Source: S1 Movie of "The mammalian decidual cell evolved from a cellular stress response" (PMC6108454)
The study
The authors isolate endometrial stromal fibroblasts (ESFs) from the uterus of a nonpregnant grey short-tailed opossum, Monodelphis domestica, a marsupial. They expose the cultured cells to the signals that make human ESFs differentiate into decidual stromal cells, and ask how the opossum cells respond.

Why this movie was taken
It follows living opossum ESFs in culture during exposure to 8-br-cAMP (a cyclic AMP analogue) plus MPA (medroxyprogesterone acetate, a progesterone analogue). The methods give 0.5 mM and 1 µM as the usual doses; the dose in this movie is not stated. Single panel, transmitted-light greyscale with a greenish tint (looks like phase contrast; not stated), no fluorescent marker mentioned; black side bars are not image. The caption says one image every 30 s over the first hour of treatment, but the file holds about 318 distinct frames, more than that predicts, so the true time per frame is unsure. No clock or scale bar is visible in the frames seen.

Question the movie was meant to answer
Does the shape or appearance of the cells change during exposure to 8-br-cAMP/MPA, and if so how and when?

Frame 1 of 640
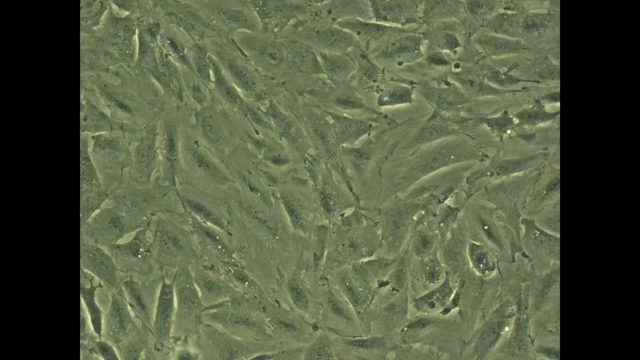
These opossum endometrial stromal fibroblasts are the connective-tissue cells of the uterine lining, grown as a sheet on the culture surface. A fibroblast normally holds itself flat by pulling with actin and myosin bundles against its adhesions to the substrate, so its outline reads out the balance between contraction and attachment. The two drugs reach it differently: 8-br-cAMP enters the cell and activates cAMP effectors, chiefly protein kinase A, while MPA acts largely through the progesterone receptor and transcription. In human ESFs the combination drives decidualization over days, so a shape change within the first hour would more likely come from cytoskeletal signalling, for example PKA restraining RhoA, than from completed differentiation. Opossum cells may not respond the same way.

At the start the cells are well spread and nearly confluent. Most are broad polygons or long spindles, with thin margins that meet or overlap their neighbours and locally align in parallel, and a darker, granular, thicker centre around the nucleus. Low contrast at most edges fits flat, adherent cells. A few are already compact, with dark bodies and bright rims, and some contain vacuoles or refractile granules, probably stressed or less attached cells. This scattered minority is the baseline for judging later rounding or retraction.

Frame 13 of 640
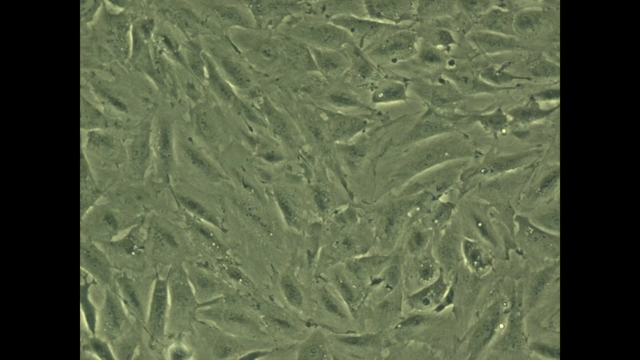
The fibroblasts largely hold their spread shape over this short opening stretch, so tension and adhesion still appear close to balance across the sheet. The broad polygons and spindles keep nearly the same outlines and neighbour contacts, with no general retraction, rounding or new gaps. The cells shift together by a similar small amount, which is movement of the field rather than migration.

The clearest local change is at the edge of the compact, vacuole-rich cell. Its bright rim breaks up and loosens on the side that carries most of the refractile granules, as expected if that margin is starting to pull away from the substrate. This cell already looked stressed at the start, so it is weak evidence for a drug response.

A small early response would not be surprising: 8-br-cAMP must enter the cells and activate PKA before actomyosin tension or adhesions could change much, and progestin-driven transcription is slower still. Without an untreated control, a slight margin change this early could also come from handling or a small focus change.

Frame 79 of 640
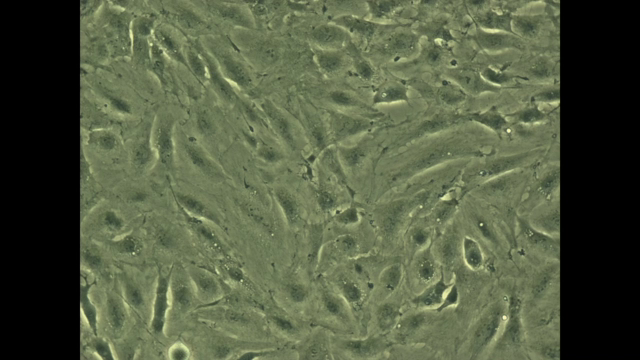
The fibroblasts are starting to pull in, unevenly across the sheet. In many polygonal cells the granular centre around the nucleus has become darker and better defined, and margins that were nearly invisible now carry bright rims, as expected if cytoplasm gathers and thickens while thin edges withdraw. In the middle of the sheet, small cells draw into dark bodies with tapering processes, and a bright cleft widens between the vacuolated cell and its pointed neighbour. The change builds gradually, while the long arched cells and many spindles stay spread.

The drugs probably act here through cAMP: PKA could restrain RhoA, so stress fibres and adhesions weaken and edges retract. Increased contraction would look similar, and a focus change or handling stress could contribute; no untreated control is shown.

The compact cell finishes drawing in its loosened edge and becomes a smooth oval, leaving a small tuft of granular material where that edge had been. The tuft may be a retraction remnant or debris that was stuck to the cell.

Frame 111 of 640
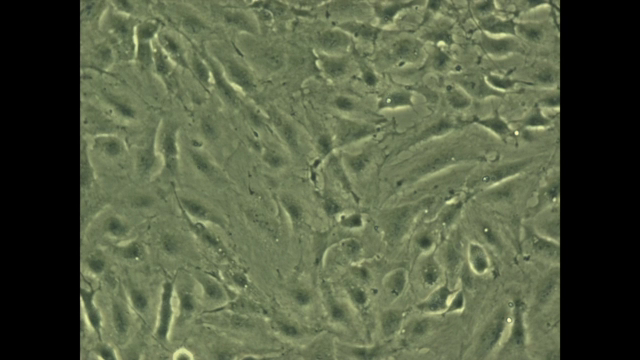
The fibroblasts continue to gather slowly toward their centres, but the sheet holds together. The clearest case is the small cell in the middle of the sheet, whose body shortens into a dense block with bright edges while it stays tethered by a thin process. Near the oval cell, a neighbour's centre becomes darker and rounder beside a bright crescent, and in the crowded upper right, stellate cells show sharper concave edges between anchored tips. That geometry suggests margins withdrawing between adhesions that still hold, which would fit PKA lowering RhoA-driven tension and adhesion turnover, though it does not separate this from active contraction.

The response remains uneven: the long arched cells stay flat, and the cleft beside the vacuolated cell changes little, so its earlier opening has slowed. Fine granules look softer across many cells, so part of the general perinuclear darkening may be focus; the outline changes are stronger evidence. No wave of detachment or cell death is visible.

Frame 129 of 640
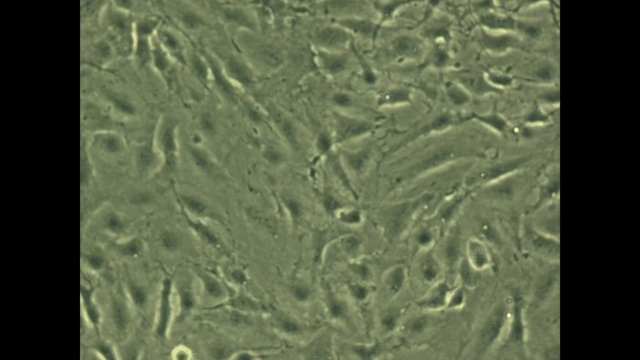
The fibroblasts keep retracting slowly and unevenly, now including a long cell bordering the arched group. Cytoplasm along that upper border gathers into a darker, thicker strand with a sharper, beaded bright edge, still joined to the stellate cell at its end. The broad arched cells beneath remain spread. This fits a thin margin drawing in while its end attachments hold. PKA-dependent loss of RhoA-supported tension and adhesion is a plausible cause, but active contraction could produce the same geometry.

Near the upper left, spindle edges also become more distinct, while the dense central cell stays compact beside a rounded, bright protrusion, possibly a bleb. The oval cell looks more granular and its rim less smooth, but a field shift near the end, possibly with a focus change, makes its internal texture unreliable. Contacts mostly persist, so this is partial remodelling of an attached sheet rather than wholesale rounding; it does not show decidual differentiation.

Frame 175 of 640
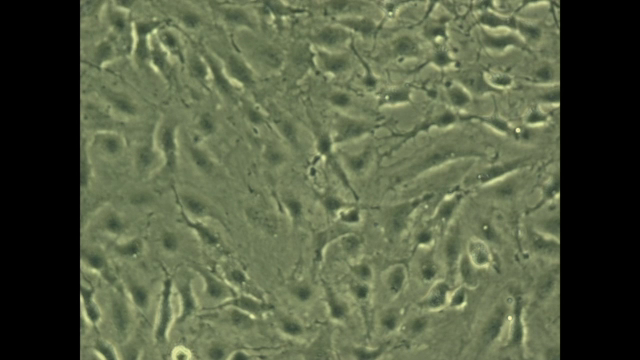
The retracting fibroblasts are now becoming branched: their cytoplasm collects around the nucleus while thin arms remain where the margins used to be. Along the upper border of the arched group, the strand narrows progressively around a dark, compact body. Its edge becomes more deeply scalloped, and its far end resolves into branching threads, as expected if the margin withdraws between adhesions that still hold. In the crowded upper right, a compact cell becomes a dark star with several arms, and the stellate cell at the center of the sheet also condenses, with a sharper process running from it. The arms are therefore probably left behind by retraction rather than grown outward.

In other cell types, cAMP causes similar stellation by lowering RhoA activity and dissolving stress fibres. Branching thus favours loss of tension and adhesion over pure contraction, without proving it. The broad arched cells stay flat, so the response remains uneven. The oval cell's rim fades as its granules stand out, possibly a focus effect.

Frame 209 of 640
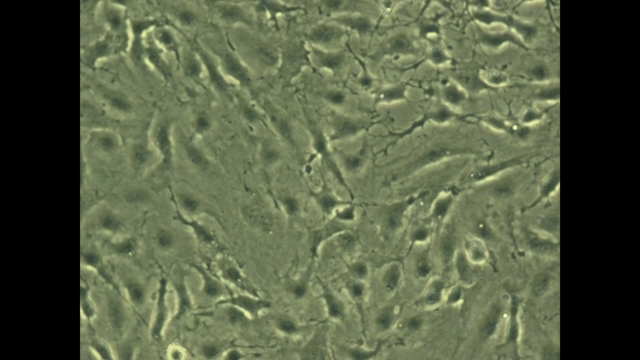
The fibroblasts keep drawing cytoplasm toward the nucleus and leaving arms behind, and the response now reaches further cells without releasing the sheet. Along the upper border of the arched group, the strand thins and loses much of its beaded, bulging edge, while its far end stands out as a clearer fork of dark threads. In the crowded upper right, cell bodies compact between branching arms. A cell just below the arched group thickens under its bright cap, and one at the right margin condenses into a dark spindle with sharp edges.

The arms keep their anchor points as the membrane between them recedes, which supports stellation by withdrawal around surviving adhesions. Lower RhoA tension through PKA remains the likeliest cause, though untested here. The broad arched cells still stay flat, perhaps because their adhesions are stronger or they are slower to respond. The central stellate cell becomes slimmer and less star-like, so progress is not uniform. Cells mostly stay attached, arguing against widespread death.

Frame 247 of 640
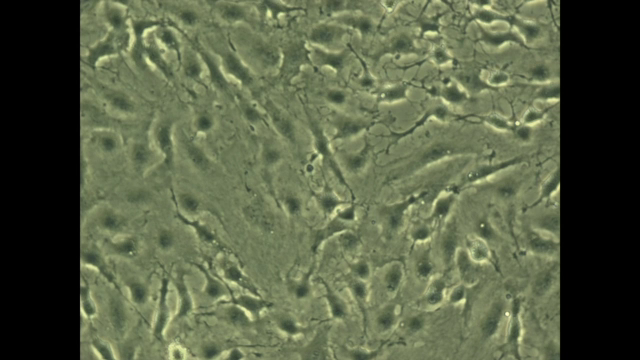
The fibroblasts are still condensing around their nuclei, and their remaining cytoplasmic bridges are now breaking down into thin threads. In the cell along the upper border of the arched group, the body shrinks to a small, bright-edged knob. The bridge on its far side, toward the compact cells, thins and opens into two fine strands around a gap. The branched arm opposite stays attached, so membrane withdraws between surviving adhesions. Among those compact neighbours, one body gradually becomes darker and rounder.

The spindle along the arched group's lower edge also narrows and darkens into a sharper taper, so the response is reaching this group's borders, while its broad cells stay flat. Across the left of the sheet most cells remain spread, although one centre becomes denser and rounder.

This slow, cell-by-cell progress fits gradual loss of RhoA-supported tension downstream of PKA, with cells probably differing in adhesion strength or cAMP sensitivity. Neither tension nor signalling is measured here. The arms still anchor the cells, and no general detachment is visible.

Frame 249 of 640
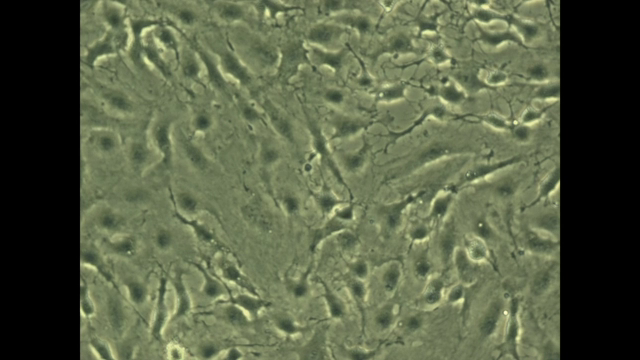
The fibroblasts do not visibly change shape over this very short step. Every cell, including the flat arched group, the condensed cells and the fine anchoring threads, shifts together by the same small amount, so this is movement of the field and not migration or a pull through the sheet. The forked bridge along the arched group's upper border still spans its gap, the small central cell keeps its tapering attachment, and the granular oval cell holds its outline.

This stability is informative about pace: the retraction builds over tens of frames, with no abrupt snap of an arm or sudden contraction here. That would fit gradual weakening of RhoA-supported tension and stepwise adhesion turnover, probably downstream of PKA, but so short an interval cannot separate this from slow contraction, nor show that the response has reached a plateau.

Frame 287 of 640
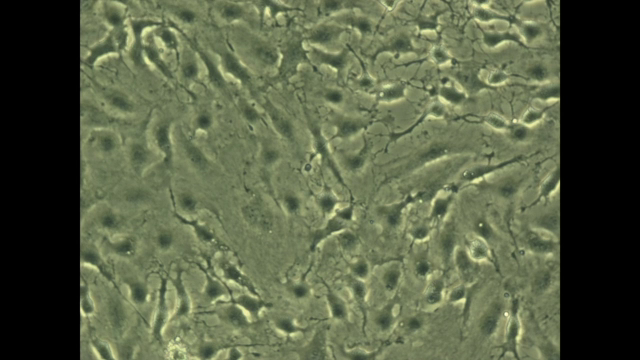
The fibroblasts are still thinning into bodies and arms, and the response is spreading along cells that border the flat areas. In the middle of the sheet, cytoplasm beside the small condensed cell gathers gradually into a dark, angular strand between that cell and a branched lower tip, where a pale, curved margin lay before. The spindle below the arched group darkens and sharpens into a longer-looking taper, and a spindle near the lower right resolves into splayed, foot-like threads at its base. Since attached ends stay nearly fixed while the cytoplasm between them narrows, retraction around surviving adhesions remains likelier than new outgrowth.

The pair of strands along the arched group's upper border persists, so even very thin bridges can hold. PKA-dependent loss of RhoA tension still fits, without being tested here.

One already bright, rounded cell at the lower edge becomes a broader granular cluster, possibly blebbing or breaking up; focus could contribute. It is an exception, as most cells remain attached.

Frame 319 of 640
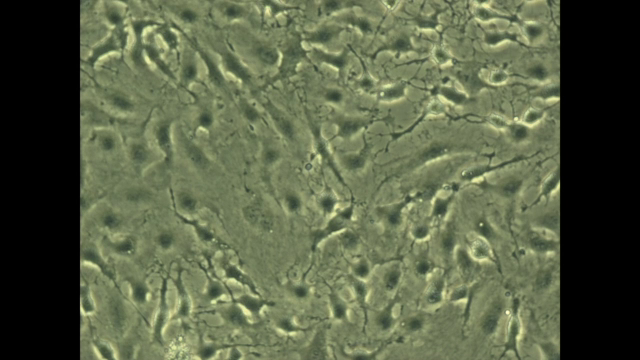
The fibroblasts are still withdrawing cytoplasm around anchored arms, but gradually, and most of the pattern set earlier persists. In the upper middle of the sheet, a once diffuse, spread cell is resolving into a darker, branched strand reaching toward the neighbouring spindles, so flatter areas are still being recruited. Along the arched group's upper border, the knob-like cell body loses its dark centre and gains a bright, granular rim while its forked bridge holds. In unstained cells viewed this way, a body that turns from dark to bright is usually becoming thicker, so this cell is probably beginning to round up on its arms. The compact neighbour below the bridge darkens and rounds slightly.

Persistent attachments alongside shrinking webs of cytoplasm still fit cAMP-driven loss of RhoA tension, without excluding contraction. The broad arched cells remain mostly spread, showing that sensitivity or adhesion still differs between cells.

The rounded cell at the lower edge spreads further into a cluster of bright beads, which looks more like blebbing or fragmentation than stellation. Such damage remains exceptional here.

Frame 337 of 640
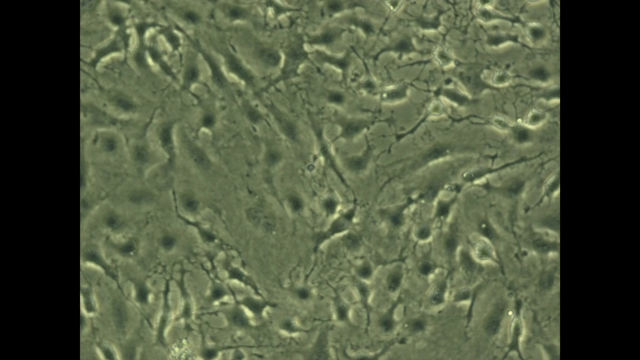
The fibroblasts largely hold the branched, partly retracted form they had already reached, with only slow local remodelling. The fine arms and forked bridge remain anchored, and the cells' small common displacement is field movement. The broad arched cells stay spread, although the bright edge of one looks shorter, which could mean that its margin is beginning to draw in. The view turns dimmer and slightly softer here, so this edge and the apparent fading of a pointed cell's sideward arm beneath the arched group's upper border are weak evidence.

In the crowded upper right, a few already compact cells look rounder and more granular. The body at the base of the long forked arm keeps its bright, granular rim, so it is probably still thickening on its tethers.

The slow pace suggests the remaining adhesions bear what tension is left, which still fits PKA-driven loss of RhoA activity. This interval is too short to show a plateau. The beaded cluster at the lower edge persists without clearly spreading to its neighbours, so that damage stays local.

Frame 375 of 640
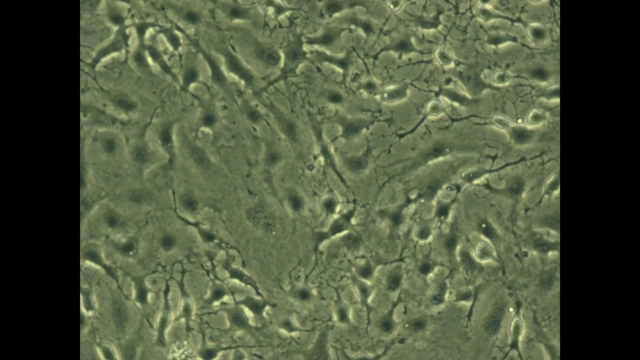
The fibroblasts keep their branched form while several already retracted bodies round up on their arms. In the crowded upper right, two granular cell bodies gradually become smoother and more compact, with brighter rims, yet their processes stay attached. This looks like the last web-like cytoplasm drawing in around the nucleus, so the body becomes thicker while the surviving adhesions hold the arms.

Beside the compact cell below the arched group's lower border, a pale, rounded dome becomes clearer, and similar domes stand out between arms at the lower left. They could be blebs, where membrane lifts from a weakened cortex, or thin cytoplasm bulging between anchors. Sharper focus contributes to their visibility.

The arched group is no longer wholly spared. The bright edge of one broad arched cell stays shorter and thicker even as focus sharpens, and a darker centre stands out in the cell below it, as expected if both are starting to gather cytoplasm around their nuclei. The beaded cluster at the lower edge stays local. Slow rounding on persistent tethers still fits PKA-driven loss of RhoA tension, though residual cortical contraction could help round the bodies.

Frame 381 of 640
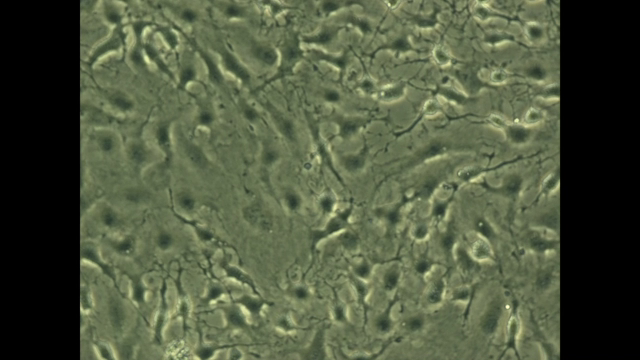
The fibroblasts do not visibly change shape over this very short step. Bodies, arms and flat cells all shift together by the same few pixels, which is movement of the field rather than migration or contraction. The rounded bodies in the crowded upper right stay tethered, the partly drawn-in arched cells keep their outlines, and the beaded cluster at the lower edge has not spread.

The pale domes beside the compact cells below the arched group also keep their outlines. In other cells, blebs typically swell and are then pulled back over about one to two minutes as actomyosin rebuilds beneath the membrane [PMC4632591]. This step covers only one or two new images, about a minute at the stated interval, so steady domes lean toward thin cytoplasm bulging between anchored arms without ruling out blebs.

The retracted cells are at least briefly stable on their remaining adhesions, consistent with slow remodelling under low RhoA tension, but this does not establish a plateau.

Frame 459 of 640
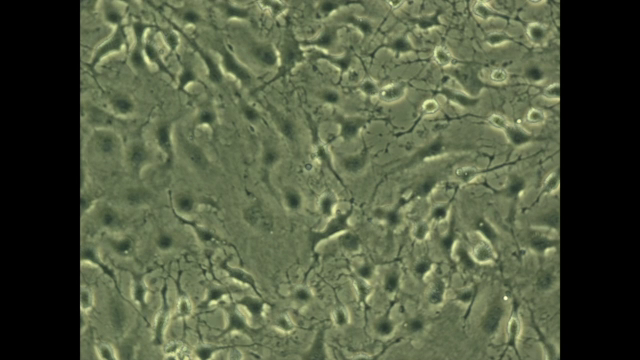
The fibroblasts are moving further from branched shapes toward rounded bodies on thin tethers. In the crowded upper right, the granular body at the base of a long forked arm gradually loses its webbed outline and becomes a small, smooth, bright-rimmed ball, while the arm stays anchored. Neighbouring bodies also round up, and two narrow bodies along the lower part of the sheet become compact ovals. The bright rims fit thicker cells standing higher off the substrate.

With the spread cytoplasm largely withdrawn and little adhesion beneath the body, even modest cortical tension could round it. Loss of RhoA-driven stress fibres through PKA may therefore have come first, with residual actomyosin finishing the shape; neither is measured here.

The arched group now clearly joins the response. Its broad cell draws into a dark, tapered body beside a short bright edge, and the spindle along its lower border gathers into a bright-rimmed, granular body at the base of a long arm. Several pale domes persist, and one beside a compact cell below the arched group shrinks only slowly, which favours bulging thin cytoplasm over rapidly cycling blebs. Many cells on the left remain flat, so no uniform end state has been reached.

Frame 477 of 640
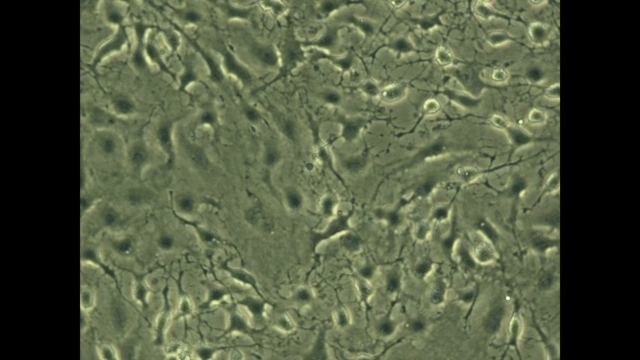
The fibroblasts hold the partly retracted state they had reached, with rounded bodies resting on thin anchored arms. The bright ball on its forked arm in the crowded upper right neither shortens its tether nor respreads, and the arched cell keeps its dark, tapered body without spreading again. A few rounded neighbours look slightly crisper and more compact, and the cells' common displacement is field movement. With so few images in this step, so small a difference is what the slow, steady pace of the preceding stretch would give, so it does not show a pause.

The pale domes, including the one beside that ball, keep their size throughout. This adds modest support for thin cytoplasm bulging between anchors over rapidly cycling blebs, although slow or stalled blebs remain possible.

Residual cortical tension probably stays close to what the remaining adhesions can hold, as expected if PKA has lowered RhoA activity without abolishing attachment. The lack of respreading suggests the signal persists.

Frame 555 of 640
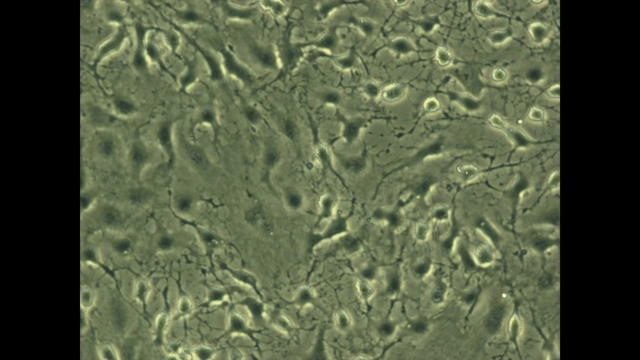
The fibroblasts continue to retract slowly and steadily. In the middle of the sheet, a dark cell above the arched group's near end becomes a compact star with several arms, and the broad pale area beside it flattens as the cell draws in. At the left, the pale edge beside a flat cell's dark center resolves into a branched dark arm. Other pale domes persist, and one below a star-shaped cell near the lower middle of the sheet becomes clearly brighter. Domes that last this long are more likely thin cytoplasm held between anchors than blebs, which in other cells are pulled back within one to two minutes [PMC4632591].

The arched group continues its response. The dark, tapered body of its broad cell gains a sharper, longer-looking tail, as expected if its margins narrow around an attached end. Its slower response may reflect stronger adhesions or slower loss of RhoA-supported tension downstream of PKA, neither measured here.

In the crowded upper right, the ball on the forked arm shrinks slightly while staying tethered, and an oval neighbour broadens a little instead. The granular body on the long arm below the arched group becomes brighter and more ragged. Much of the left remains flat, and detachment is still not general.

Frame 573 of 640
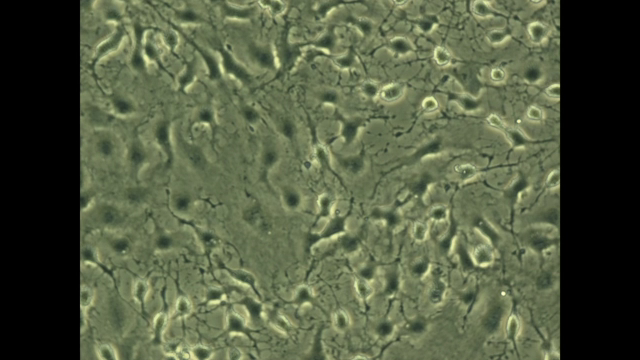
The fibroblasts change little over this short interval and keep the stellate and rounded forms they had reached. In the crowded upper right, the bright balls stay on their tethers without respreading or coming free, and most cells in the middle of the left side remain flat. The arched cell keeps its dark, drawn-out tail. The cells' small common displacement is field movement.

The pale dome just below a star-shaped cell near the lower middle of the sheet holds the size and brightness it had already reached, as do the domes in the middle of the sheet. A bulge that stays steady suits thin cytoplasm between anchors better than a bleb that is pulled back within a minute or two.

Persistent tethers and no visible respreading fit a lasting cAMP signal that keeps RhoA-supported tension low while the remaining adhesions hold, though neither is measured here. Retraction has been slow but continuous, so a small difference over so few images does not establish an end state.

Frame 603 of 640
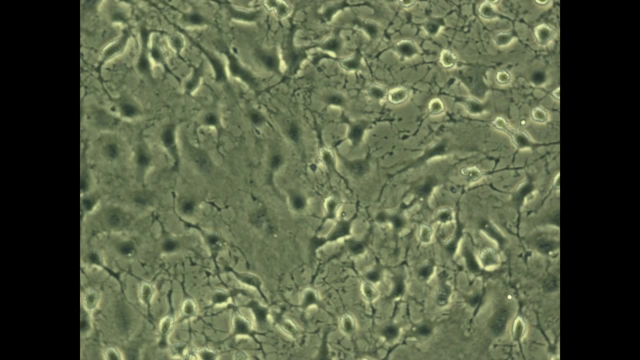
The fibroblasts largely hold their stellate and rounded shapes, and what retraction remains is slow compared with the first part of the movie. In the crowded upper right, the small balls stay compact on their tethers without respreading or breaking free. Near the right margin, one tethered oval cell is an exception: its halo broadens, so the cell may be swelling, blebbing or settling flatter. In the middle and lower right, dark bodies, their arms and the pale domes between them keep nearly the same arrangement, and the common displacement is field movement.

The dome below the star-shaped cell near the lower middle of the sheet also stays as distinct as before. Such steady domes again suit thin cytoplasm bulging between anchors better than rapidly cycling blebs.

Continued anchorage without recovery suggests that residual tension and the remaining adhesions are close to balance while cAMP signalling probably persists. Flat cells in the middle of the left side beside strongly retracted ones elsewhere still show that the response is uneven. Slow change continues, so this is not proof of an end state.

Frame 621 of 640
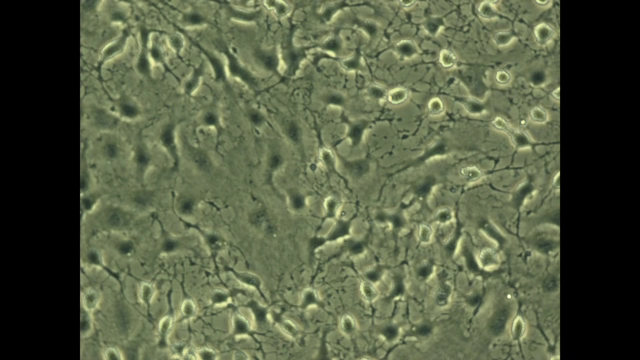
The fibroblasts do not visibly advance their retraction over this short interval; the stellate and rounded cells stay balanced on their remaining attachments. In the lower right of the sheet, the compact bodies, the branching threads between them and the pale domes keep their arrangement, with only a common field movement. The tethered balls in the upper right neither respread nor come free, the arched cell stays narrowed to its dark taper, and broad cells remain flat on the left.

The lack of recovery would fit a lasting signal, since 8-br-cAMP is known to resist breakdown by phosphodiesterases better than natural cAMP and could keep PKA active. Many thin arms still carry small dark beads along their length. In other cells, processes short of actin support can bead this way as membrane tension gathers the leftover cytoplasm, so the beads probably reflect a weakened cytoskeleton here too, though actin is not labelled. Such a short hold still does not establish an end state.

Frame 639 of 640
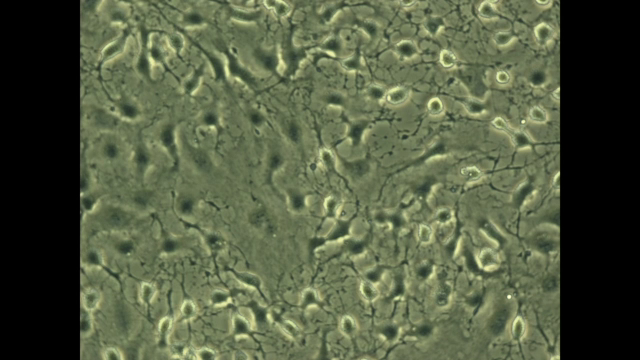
The fibroblasts end the movie still stellate or rounded on anchored arms, with almost no visible remodelling in this last short step. Below the arched group, the ragged, bright body on its long arm keeps its shape, and its arm stays attached. In the crowded upper right, the balls hold their size, while the oval cell near the right margin keeps its broad, pale halo and widens at most slightly. The arched cell remains a narrow, dark taper.

The ragged body may reflect residual cortical tension, or damage in an over-retracted cell; its stability here favours neither. Across the movie, slow retraction around surviving adhesions, without general detachment or respreading, best fits cAMP-driven loss of RhoA tension through PKA, though neither was measured and no untreated control is shown. In prostate epithelial cells, raising cAMP rounds the body between thin processes within an hour through PKA, and RhoA explains only part of it [PMC3510439], so other PKA targets are possible here too. Flat cells persist on the left. Shape alone does not show decidualization, and MPA's share is unknown.

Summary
These uterine stromal fibroblasts stay flat by balancing actomyosin tension against adhesion to the substrate. At frame 1 they form a nearly confluent sheet of broad polygons and spindles. Little is obvious by frame 13, but by frame 79 margins withdraw and cytoplasm gathers around nuclei. By frame 175 many cells are stellate, their arms left where membrane receded between surviving adhesions. From about 319 to 477, many bodies round up on thin tethers, especially in the crowded upper right. The arched group responds later: its broad cell shortens its edge from about 319 to 375 and is a dark taper by 459. The picture changes fastest in roughly the first 100 frames, then settles by about 340 to a slow, steady pace that continues to the end, with no clear lull. Parts of the left stay spread.

Loss of RhoA-supported tension through PKA is the likeliest cause, from work in other cells; it was not measured here. The picture is renewed only once every four file frames, so there are about 160 images: about 80 minutes at the stated 30 s, or about 22 s per image if they span exactly one hour.

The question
Yes, the cells change shape, but the movie answers only partly. The change itself is clear: spread cells (frame 1) are retracting by frame 79, widely branched by 175, more deeply retracted by 319, and often rounded on tethers by 477 to 639. It is gradual, uneven between cells, and shows no general recovery or detachment.

At 30 s per image, retraction is clear by about 10 minutes, branching by 22, and rounding by 60; if the film spans exactly one hour, these become about 7, 16 and 45. Without an untreated control, handling, medium or imaging stress cannot be excluded as causes. The movie cannot separate 8-br-cAMP from MPA, and shape alone does not establish decidualization.

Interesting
1. Two-step shape change. One cell bordering the arched group goes from a strand (175) through a granular, bright-rimmed body (319) to a small bright ball on a forked arm (459). Lost tension may come first, with residual cortical contraction rounding the body later. The sequence is fairly certain, the mechanism speculative. Test: live actin and RhoA reporters, with PKA or ROCK inhibitors and each drug alone.

2. Unequal sensitivity. The upper right retracts early and strongly, the arched group later, while parts of the left remain flat at 639. Cells may differ in adhesion, cAMP response or identity. The difference is clear, its cause unknown. Test: a PKA activity reporter during treatment, then staining the same cells for focal adhesions and stromal markers.

3. Possible stress or injury. Arms become beaded, and one already rounded cell at the lower edge starts to bead by about 250 and is a bright granular cluster by 287. This could mean cytoskeletal weakening, blebbing or death; confidence is low. Test: caspase, membrane-integrity and oxidative-stress dyes, then drug washout to see whether cells respread, alongside vehicle controls.

